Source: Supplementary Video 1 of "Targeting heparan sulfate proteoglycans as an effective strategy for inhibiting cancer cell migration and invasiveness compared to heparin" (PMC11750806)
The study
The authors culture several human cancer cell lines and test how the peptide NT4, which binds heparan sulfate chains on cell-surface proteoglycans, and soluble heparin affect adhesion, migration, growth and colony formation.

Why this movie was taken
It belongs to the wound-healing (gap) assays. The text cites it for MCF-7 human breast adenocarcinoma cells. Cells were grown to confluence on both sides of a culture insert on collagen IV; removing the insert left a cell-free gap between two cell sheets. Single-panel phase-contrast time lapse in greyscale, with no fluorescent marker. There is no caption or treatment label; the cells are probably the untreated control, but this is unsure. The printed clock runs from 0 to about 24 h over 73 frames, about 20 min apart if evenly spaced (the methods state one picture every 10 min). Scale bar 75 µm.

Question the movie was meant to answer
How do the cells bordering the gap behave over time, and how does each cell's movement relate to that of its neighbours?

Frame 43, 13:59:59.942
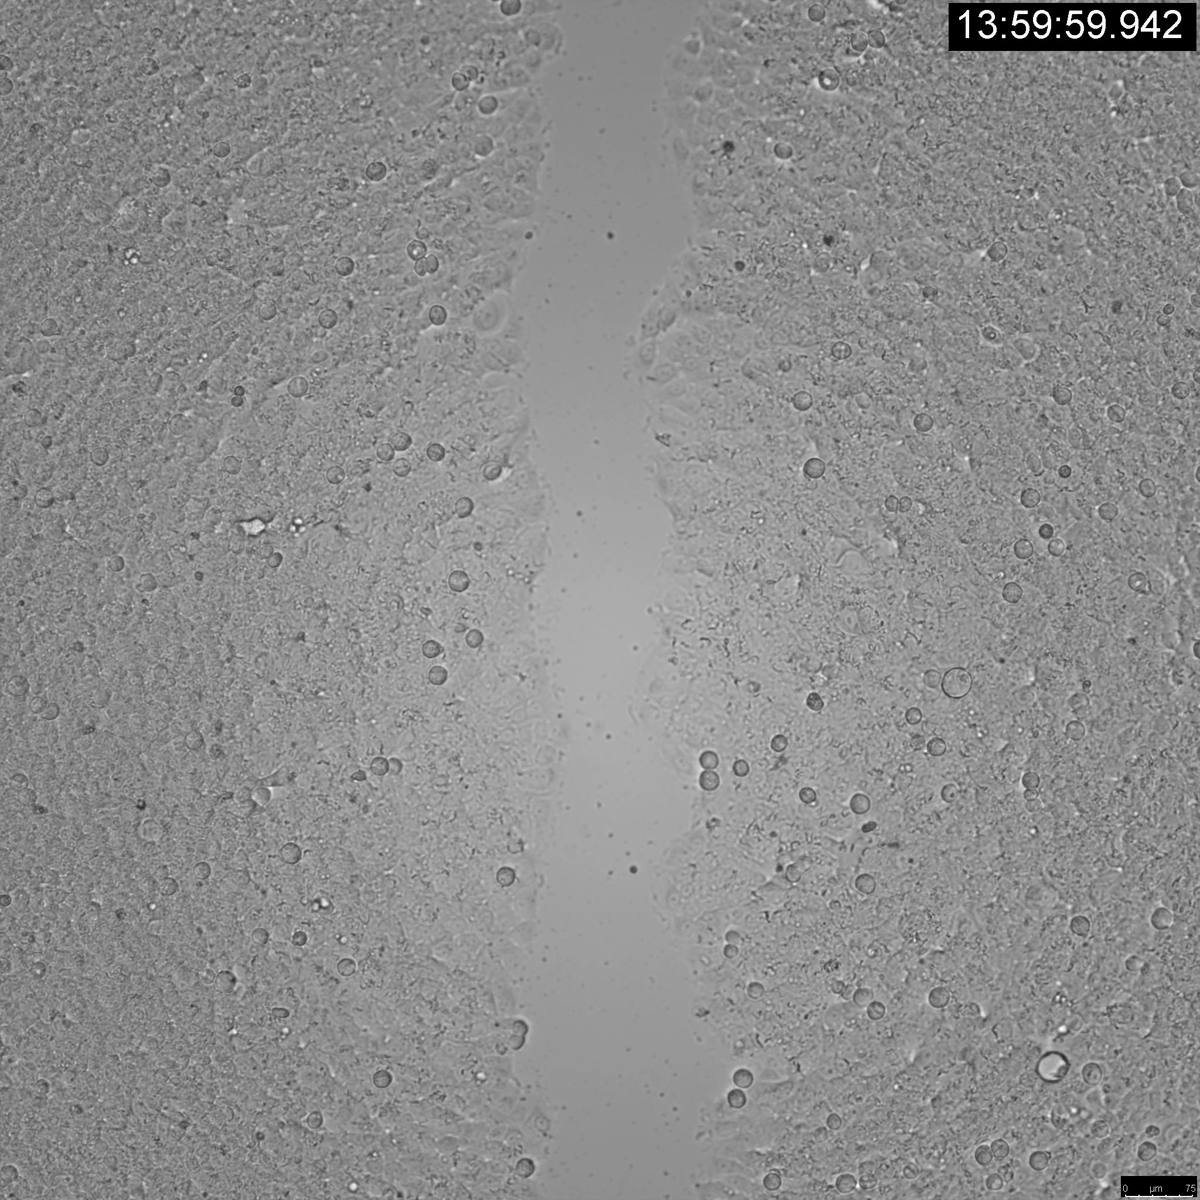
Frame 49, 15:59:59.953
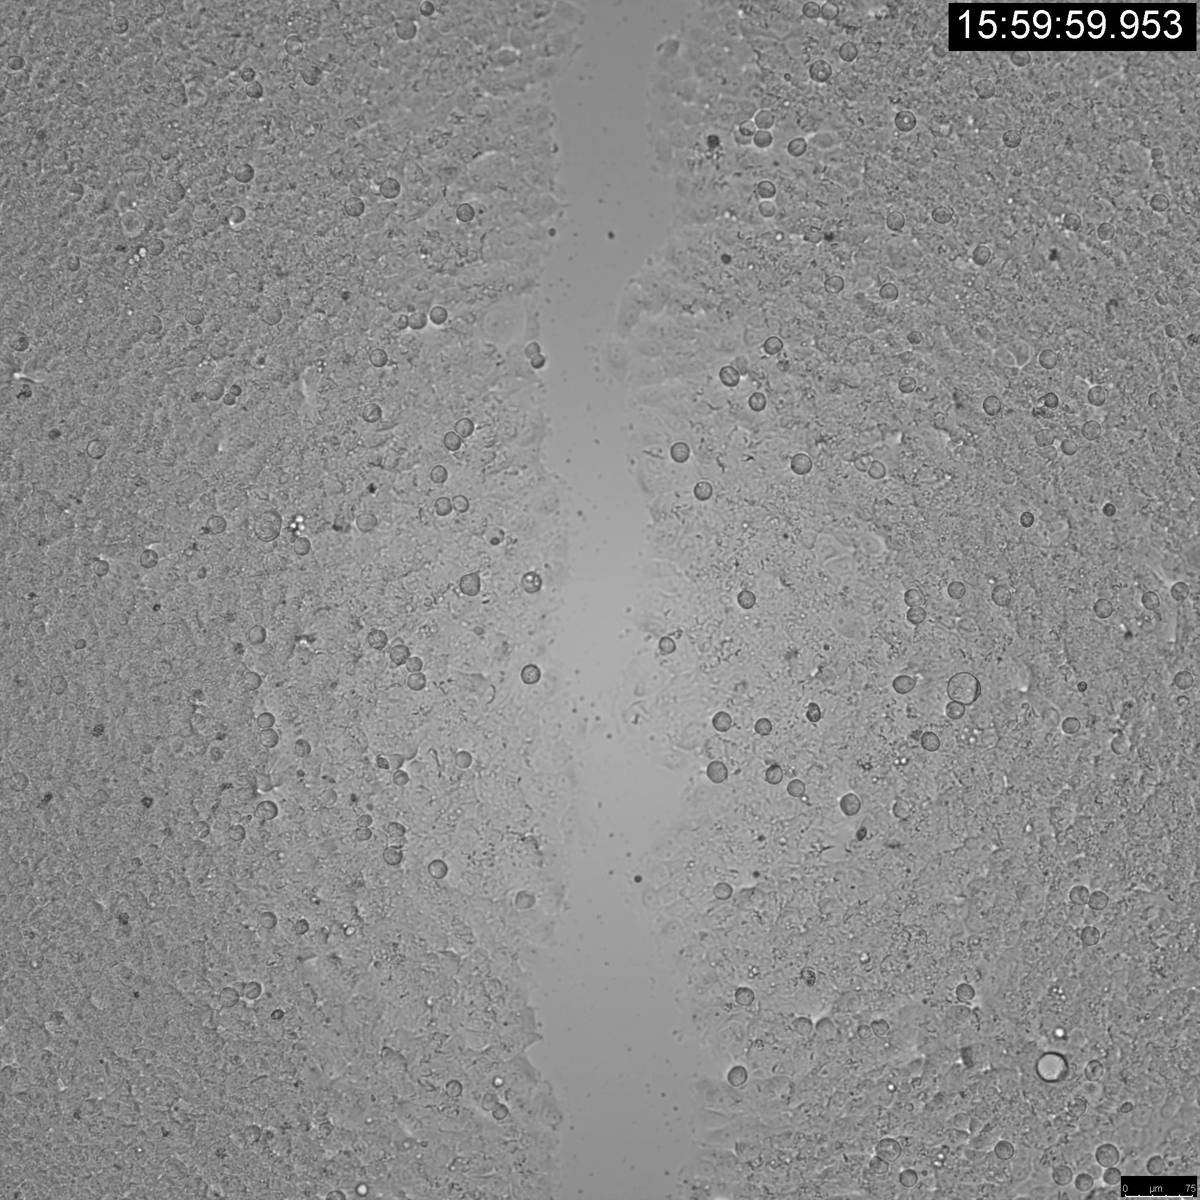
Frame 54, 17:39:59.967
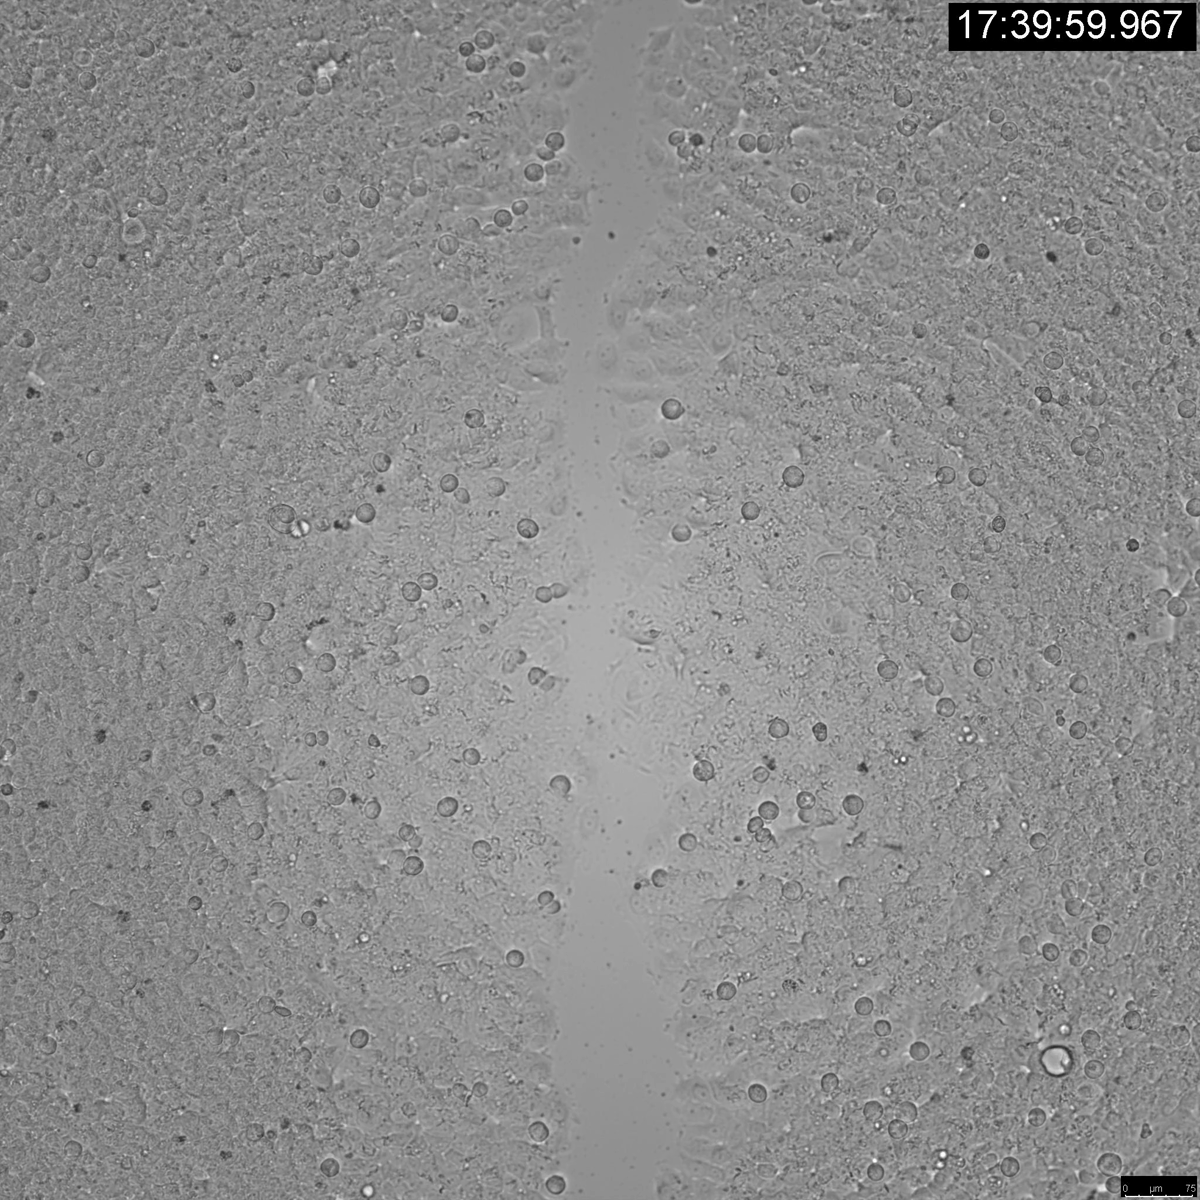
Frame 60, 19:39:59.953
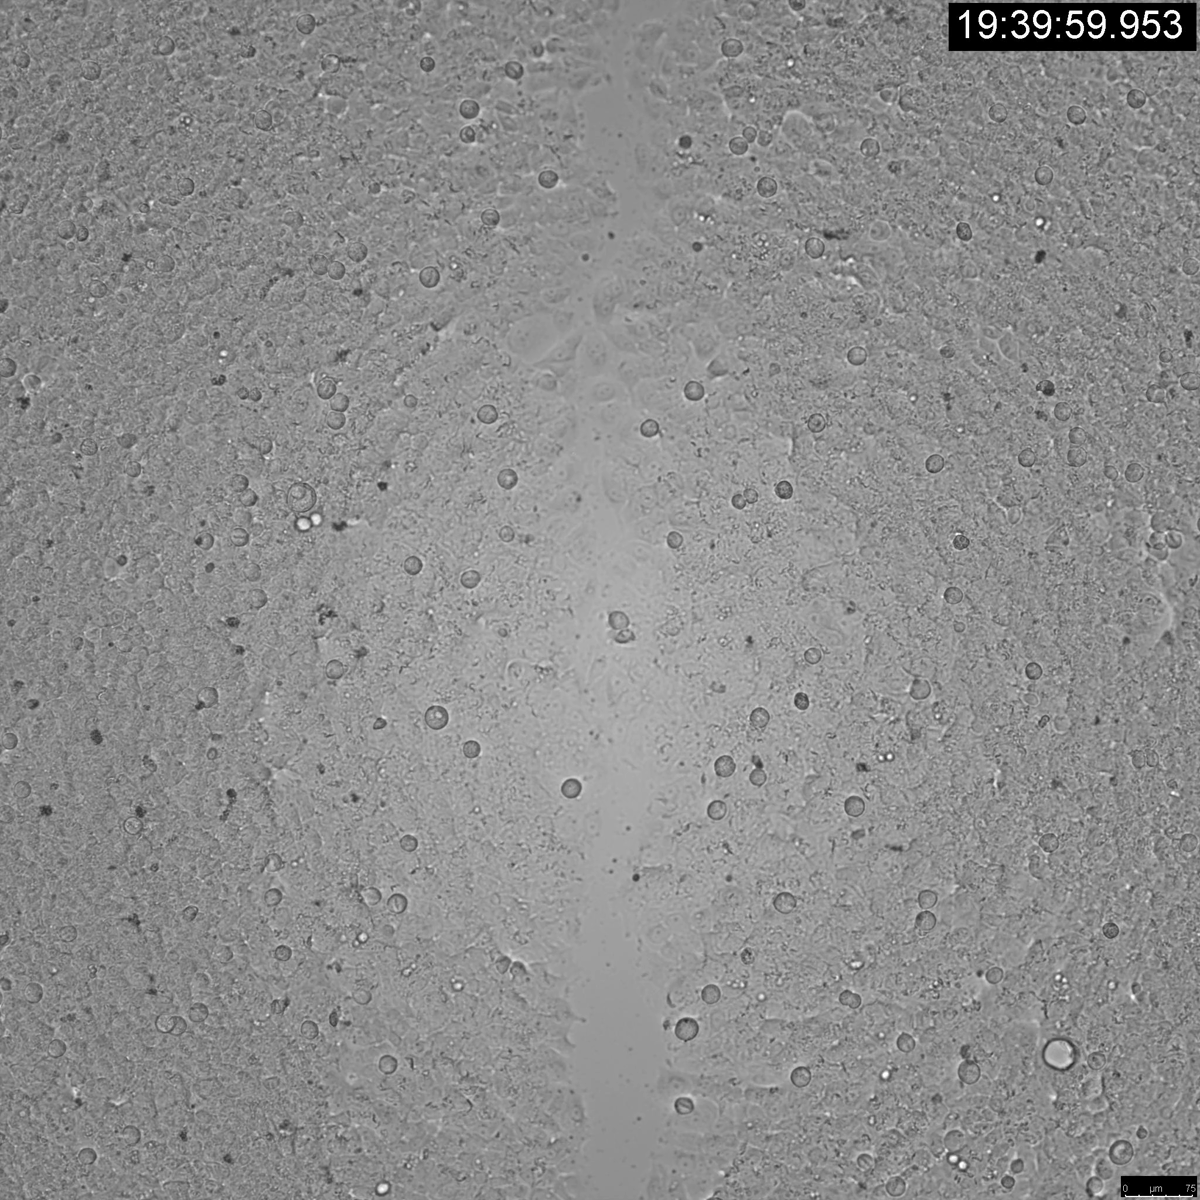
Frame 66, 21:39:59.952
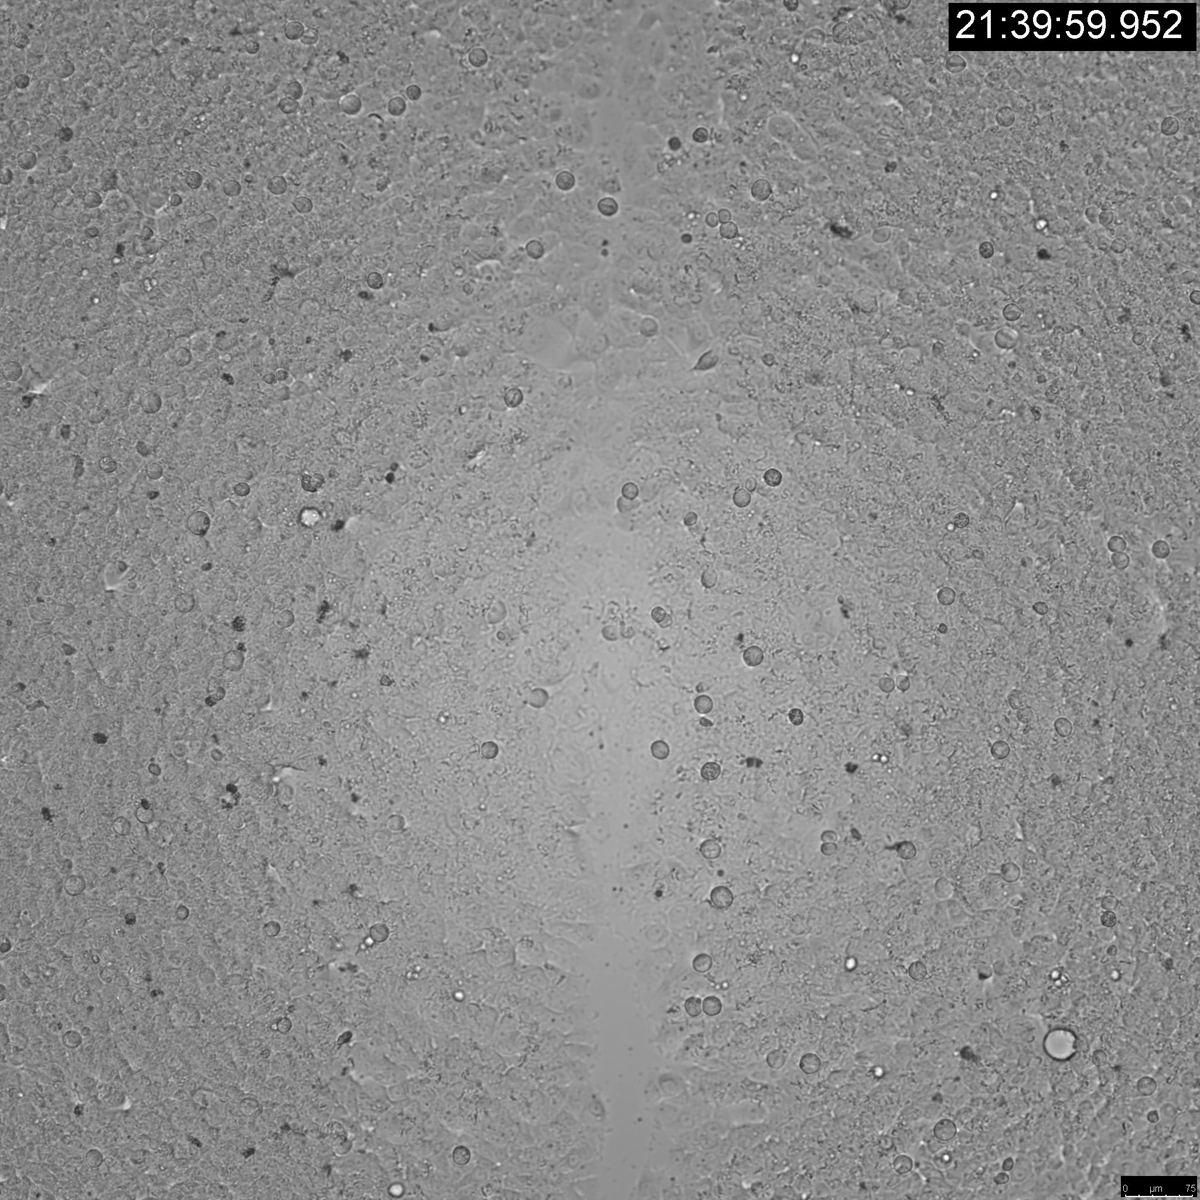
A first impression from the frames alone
A border cell may stay round for about 12 h, hold nearly still while the sheet passes it, then darken. A sharply round cell sits in the right notch from about 12 h. A round cell is present at nearly the same place in almost every later sampled frame to 24 h, although the right front moves well beyond it. From about 21-22 h the cell there looks darker and more granular. My notes followed it only to about 16 h. If it is one cell, it far outlasts the divisions seen here, which finish in about 20-100 min. It also ignores the flow of its neighbours, so the sheet would be parting around a pinned or weakly coupled cell, and that cell may have helped make the notch. It could be arrested in mitosis and then dying. Identity across frames is inferred from position, and several round cells may have taken turns there.

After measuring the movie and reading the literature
A round edge cell stalls, then darkens
In a closing gap of breast cancer cells, one border cell rounds up at 12 h and stays round without dividing for over nine hours while the sheet moves past it, then shrinks and darkens as a dying cell might, whereas 23 of 24 other round cells in the field stop being round within about four hours.

First, the limits. The movie has no chromatin or death marker, the paper has no second movie, and the one test of whether round border cells slow the front came out against it: ten such events show no reliable delay. What follows on the long-lived cell is one cell.

At about 12 h this cell rounds up on the right border within one 20-min interval, and I followed it in every frame to 24 h. Two other round cells touch it, but each divides or respreads while the target keeps its size and texture. For 9 h 20 min it stays pale and undivided. Between frames 65 and 68 it darkens about twofold, shrinks from 22 to about 19 px and fills with bright spots. That suits a dying cell, but death is inferred.

Is that unusual here? Of 24 randomly drawn round cells, 23 left the round state within about 4 h, many by splitting in two; one stayed. So rounding in this field is mostly ordinary division and the target is an outlier. It is not unique: of 12 other long-round cells picked for their length, five end or spend most of their time dark, and seven do not darken.

The sheet does pass it. To frame 66 it moved 9 px inward while its neighbours moved about 55, or about 35 counting only the cells behind it; afterwards it kept pace. An earlier estimate that included bare gap showed no lag in the first four hours, so that part is less secure. It is not pinned but jitters in place, as a loosely held cell would. Most round cells do follow the flow.

The notch beside it deepened from about 3 to 50 px after rounding, but it had briefly been 21 px deep before, and of four longer-lived border cells two went the other way. Cause is not shown.

I favour failed mitosis followed by death (0.6); rounding unrelated to mitosis is the main rival, since no stable metaphase plate is visible. Light, culture stress or an unlabelled treatment are untested upstream causes. The passages I read do not mention the event; Figure 2 gives only end points for this line and Figures 3-5 are fixed cells. The nearest paper opened follows cells from drug-imposed arrest to death. What is left as new is a single drug-free-looking example at a moving front.

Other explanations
1. Several cells in turn (0.07). For: two visitors, 20-min sampling. Against: present in every frame; visitors divide or respread separately.
2. Non-mitotic rounding: detachment or slow death from the start (0.33). For: no clear plate, jitter, dark end. Against: over 9 h of clean round shape, same look as dividing cells.
3. Light or culture stress as upstream cause. For: detected round cells rise from 3-10 to 80-90 per frame; light-prolonged mitosis is known. Against: 23 of 24 sampled round cells finish within about 4 h; light dose unknown. Untested, not exclusive.
4. NT4 or heparin. Treatment unlabelled; near-closure at 24 h fits control or heparin better. Cannot be excluded.
5. The round cell made the notch (0.2). For: deepening after rounding; 98th percentile of positions at 11 frames. Against: depth 21 px at f28-29 before rounding; 10 border events, +4.0 vs -1.0 px at 6 frames (p=0.08), +1.8 vs +0.2 at 9 frames (p=0.36). Among the 4 longer-lived events, the 6-frame change is -8, +7, -18 and, for the target itself, +25, so 2 of 4 go the opposite way; at 9 frames longer events average -12.
6. Round cells in general ignore the flow: not supported. 81 round tracks, 2.44 versus 1.76 px/frame for neighbours, mostly short and noisy; the 20 longer tracks show no difference (+0.11 +/- 0.26, n=16; +0.17 +/- 0.71, n=4).

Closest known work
Nearest: PMC10764939 (opened by passages): single cells tracked live from mitotic entry to apoptosis during nocodazole arrest. Same: long round phase then death. Differs: drug-imposed, not at a migrating front.
PMC7847029 (opened by passages): metaphase-blocked MCF-7 cells lack protrusions and form loose clusters. Same: cell line, weak cohesion. Differs: suspension, drug block.
PMC2747574 (opened by passages): MCF-7 phase time lapse at 20 min; two or three deaths expected among all control cells. Differs: topotecan, no wound, no mitotic durations in the passages.
PMC10620154 and PMC12738901 (opened by passages): light prolongs mitosis or rounding, mostly by tens of minutes. Differs: controlled light doses.
PMC4696517 (opened by passages): MDCK cells unable to round or escape confinement more often die. Differs: micropillars.
LEFT AS NEW: one example, without added anti-mitotic drug as far as the paper states, at a moving MCF-7 border. My searches found no report of it; they cover titles and abstracts only.

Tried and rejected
Automatic linking broke the target into f37-58 and f56-70 where a round cell touched it; fixed by seeded tracking and by eye. Automatic lifetimes (median 2 frames) are broken by jitter and debris, so no survival curve is claimed; the 24-cell sample was scored by eye instead. A check neighbours included bare-gap patches and gave no lag for f37-48 (-11 vs -8); a check without those patches gives -11 vs -24, so the early lag depends on patch choice. The target's second tracker piece (f56-70) kept pace with its neighbours, 1.64 vs 1.67 px/frame. A first front threshold caught debris. A first drift control used a wrong debris position, repeated; its matches after f47 are invalid because cells had covered the debris. A check returned nothing. General slowing of the front by round border cells was not supported.

